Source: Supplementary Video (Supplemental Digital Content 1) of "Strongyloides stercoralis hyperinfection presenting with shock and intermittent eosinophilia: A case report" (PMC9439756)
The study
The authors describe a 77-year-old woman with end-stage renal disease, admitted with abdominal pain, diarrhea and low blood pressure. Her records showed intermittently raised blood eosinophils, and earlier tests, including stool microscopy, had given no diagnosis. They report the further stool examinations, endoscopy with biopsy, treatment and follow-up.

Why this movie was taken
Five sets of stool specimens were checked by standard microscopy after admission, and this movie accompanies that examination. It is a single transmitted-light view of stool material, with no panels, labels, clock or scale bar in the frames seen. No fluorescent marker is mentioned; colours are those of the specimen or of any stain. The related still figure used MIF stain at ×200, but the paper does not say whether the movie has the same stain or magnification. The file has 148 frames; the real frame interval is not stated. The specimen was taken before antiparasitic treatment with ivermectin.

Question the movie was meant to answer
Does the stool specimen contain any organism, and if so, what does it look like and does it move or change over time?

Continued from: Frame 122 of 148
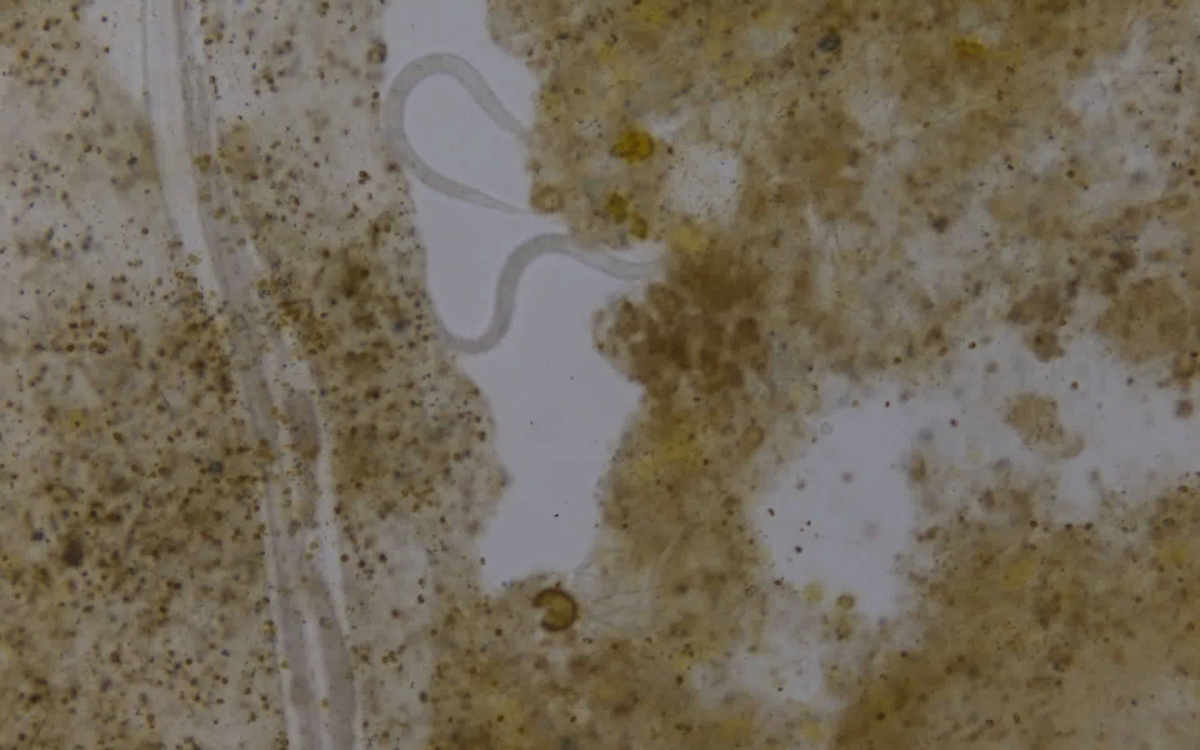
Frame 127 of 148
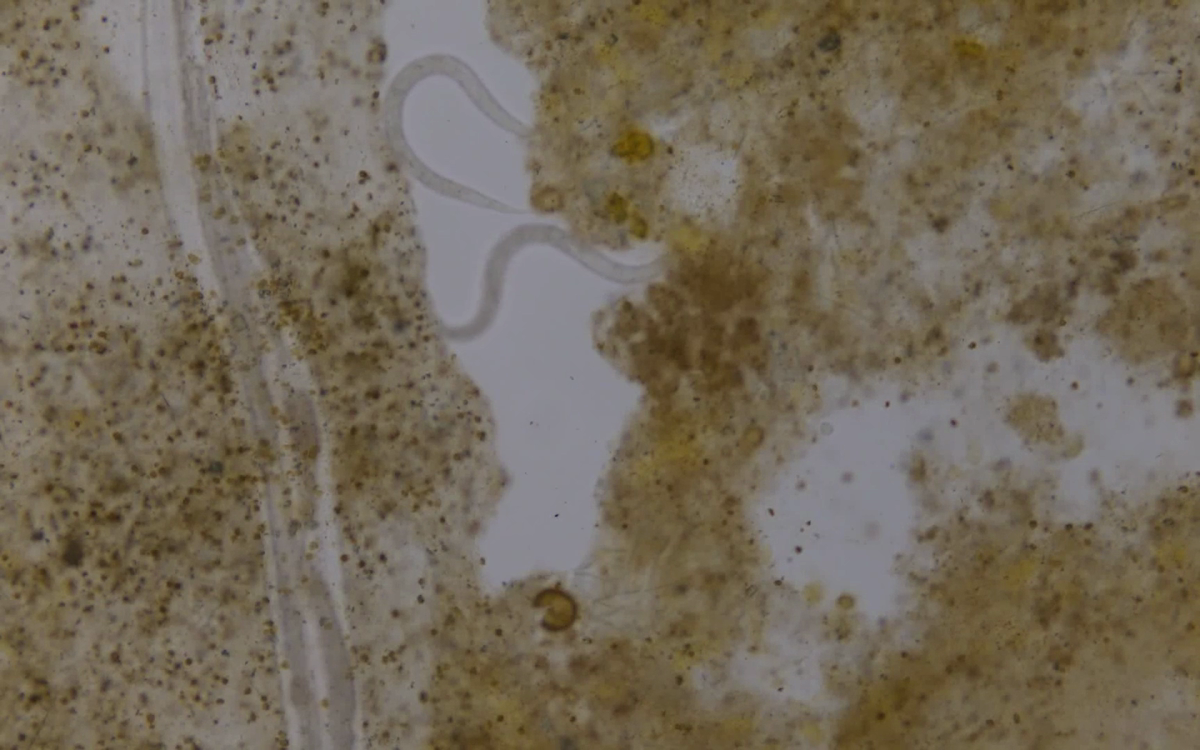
The lower animal is now the active one, shifting its whole S-shaped bend away from the brown clump faster than before. Its crest and middle arm move about two-thirds of a body width toward the opposite debris edge in five frames, a distance that took most of the previous fifteen. The trough rises by a similar amount, and less of its outer limb shows beside the residue. Meanwhile the stretch near the clump sags into a clearer opposite curve, though its visible end there stays put.

Alternating dorsal and ventral contraction passing along the body from the clump side would produce this. The body's granules keep nearly the same distance from that end, so the bend is travelling through the worm and the worm is not sliding past. The pale, oesophagus-like stretch lies beside the clump, so the head is probably there and the wave runs from head to tail, as in forward movement.

The upper animal holds its arch almost unchanged, with a slight flexing of the front arm, and its granules creep only a tenth or so of a body width further toward the residue. Its near-stillness makes shared flow an unlikely cause of its neighbour's motion.

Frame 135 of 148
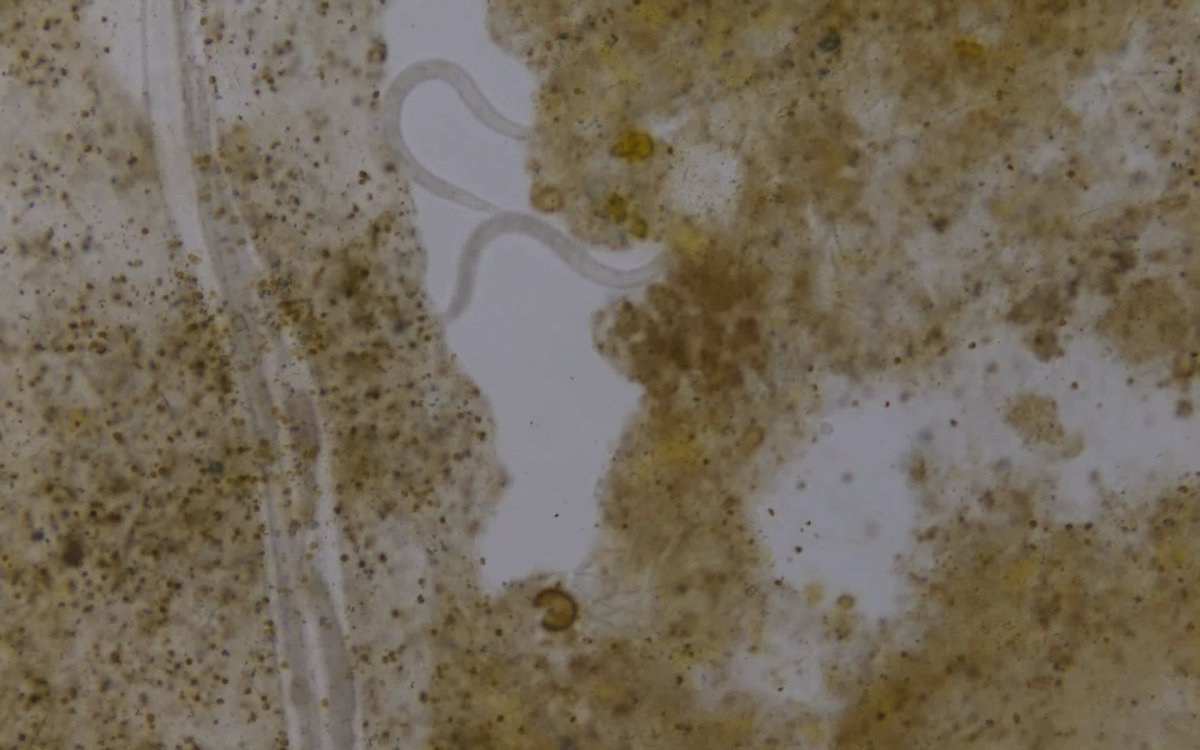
The lower animal keeps passing its S-shaped bend away from the brown clump at about its recent pace. Its crest travels a little over another body width toward the opposite debris, while the opposite curve beside the clump lengthens behind it. The trough at the far edge rises and disappears, leaving the arm to meet the residue directly. Granules beside the clump stay within about a fifth of a body width of their earlier distance from that end, so the worm is not emerging from the clump and slipping under the far residue. Muscle contraction is passing along a nearly stationary body. With the pale, oesophagus-like stretch at the clump, this is a head-to-tail wave that should drive the animal forward but gains it almost nothing.

The upper animal becomes active again: its front arm sags about half a width into a slight opposite curve beside the presumed head, perhaps the start of its next undulation. Its granules slide about a quarter of a body width further toward the residue, so it is still edging forward. Its tail tip now seems to end nearer the neighbour's crest, but the rising crest hides it, so the tip exaggerates that retreat.

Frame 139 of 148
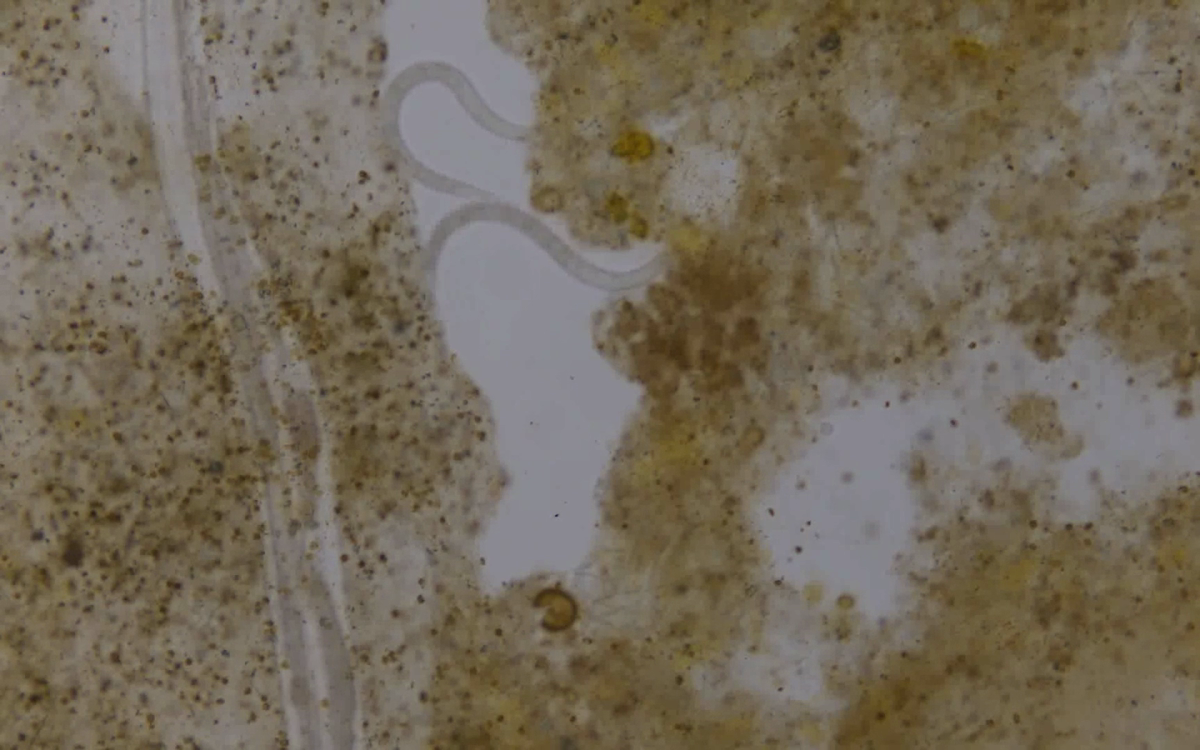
The lower animal drives its S-shaped bend further from the brown clump, this time in an accelerating burst. Its arm swings about three-quarters of a body width toward the opposite debris over the first two frames and more than a full width over the next two. The crest broadens and the arm comes to lie along the residue edge, while the curve beside the clump and its end there stay put. The doubled outline just before the end is two postures overlaid, so a video skip could exaggerate the speed.

Body-wall muscle shortening along the inside of the crest, passing away from the clump, would explain this. Granules beside the clump keep almost the same distance from that end, so the worm is bending and not sliding beneath the far residue. The arm stops once it lies against the residue edge, which may simply be blocking it.

The upper animal's tail arm lifts slightly as the neighbour's crest rises against it, so it is probably being pushed. The tip is lost in that contact and cannot be followed. Its arch and front arm sag only slightly, without a clear new wave.

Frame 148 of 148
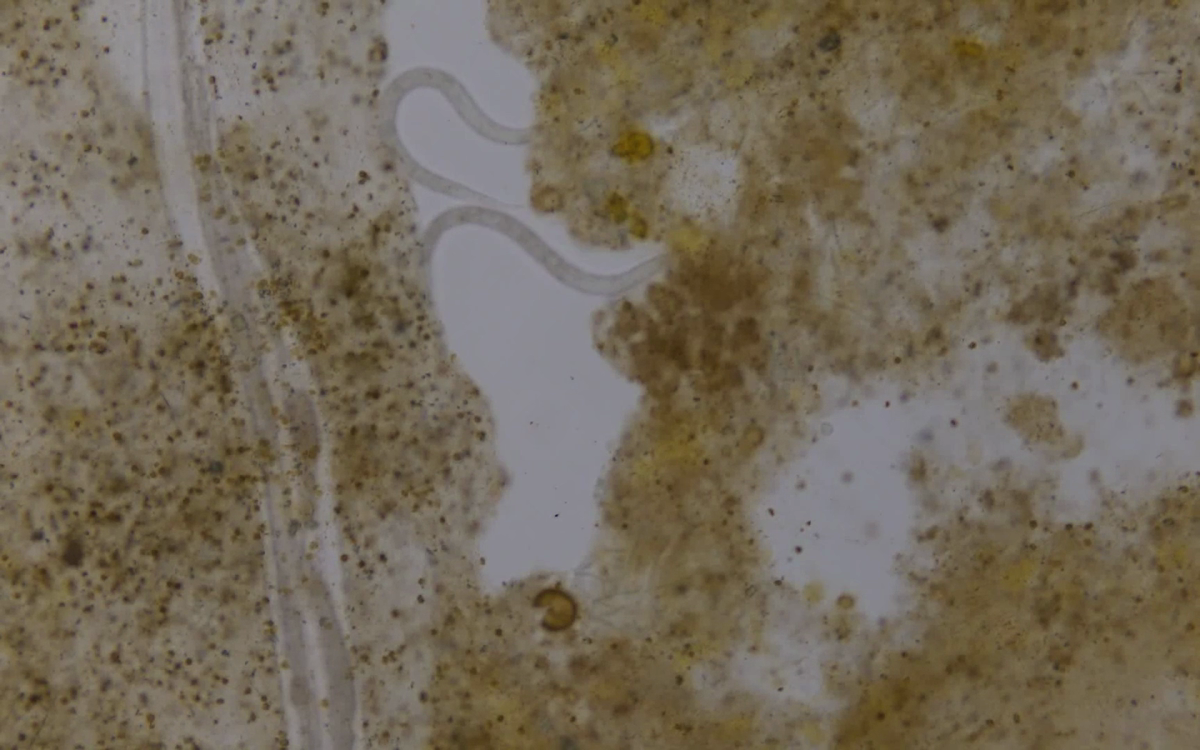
The lower animal lets its S-shaped bend settle further from the brown clump, steadily and far more slowly than in the last burst. Its arm hardly moves along the residue edge, but the middle of the body sinks over half a body width as the curve beside the clump lengthens behind it, its visible end there held. This supports body-wall contraction travelling away from the clump through a body that stays in place.

As the crest eases away, the upper animal's fine tail separates from it and again tapers freely toward the opposite debris. The tip had only been hidden by contact, but the forward slide is real: granules have moved about another third of a body width toward the residue, making roughly one body width since frame 107. Its arch sinks by about a third of a width and its front arm sags further into an opposite curve, probably a slow start to its next undulation.

The specimen thus holds two living, independently moving, nematode-like larvae with little net advance. A pale front stretch of about 27% of the body suggests a short, rhabditiform oesophagus. *Strongyloides* fits the clinical setting, but the mouth cavity, the oesophagus outline and the genital primordium remain unresolved, so this view alone cannot confirm species or stage.

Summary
Two slender, nematode-like larvae lie alive in a fluid gap in the stool residue. Nematodes bend by alternating dorsal and ventral muscle contraction against internal pressure and an elastic cuticle. From frames 1 to 44 the upper larva's bend moved toward its fine tail, while the lower one's trough travelled away from the brown clump, both in a final burst. By frame 67 the upper larva had straightened toward the opening of the gap, and the lower one had curled its clump-side end into a new, opposite bend. At about frame 68 the upper larva's tail came free, showing clearly that there were two animals; its own new bend formed near the probable head and had spread almost to the tail by about frame 97. From 107 to 148 it slid about one body width into the residue. Meanwhile the lower larva carried its crest steadily away from the clump, reaching the far edge by frame 139, while its granules stayed almost the same distance from the clump end. Both ended roughly in their starting shapes, so each completed about one undulation with little net advance.

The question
The movie answers clearly that the stool contains living, nematode-like larvae. They are pale, smooth and tapering, with a faintly granular interior. They move: compare frames 1, 39, 67, 107 and 148, in which residue and nearby specks stay put while the bodies bend differently. Frames 68–107 best show two separate animals. Identity is answered only partly. The upper larva is about 17 widths long (frames 97–107, faint ends), and its front 27% is paler than the granular rest; the lower larva has an equally long pale stretch at its clump end, where its bends begin. If the border marks the end of the oesophagus, this fits rhabditiform *Strongyloides stercoralis* larvae (about 14–15 widths, oesophagus 30%) better than filariform ones (about 24–36 widths, 42–52%; PMC11784425). However, the mouth cavity, the oesophagus outline and the genital primordium are unresolved, so species and stage are unconfirmed. Without a time scale, speed cannot be given. No development is visible.

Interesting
1. The two larvae speed up together at frames 40–44, when they lie in near contact, but then fall out of step: mid-body, the upper one's next opposite bend has passed by about frame 75, while the lower one's stays until about 90–125, depending on the position. Brief contact may have coupled them, or the shared burst may be chance. Confidence is low: one event, one pair. Timed recordings of isolated and touching larvae, with body curvature tracked, would test this.

2. A full wave produces almost no advance, although the upper larva creeps forward about one width once its front meets residue (frames 107–148). The fluid gap may offer too little purchase, or the larvae may be weakened or trapped under the coverslip. I am confident of the poor advance, not its cause. Comparing fresh larvae in saline, soft agar and stool at 37 °C would separate these.

3. The larvae are pale and motile. MIF contains merthiolate, iodine and formalin (PMC4306024), so this preparation was probably unfixed, or only just exposed. I am moderately confident. Filming larvae before and after adding MIF would show how soon movement stops and colour appears; iodine also helps reveal the diagnostic organs (PMC13461727).

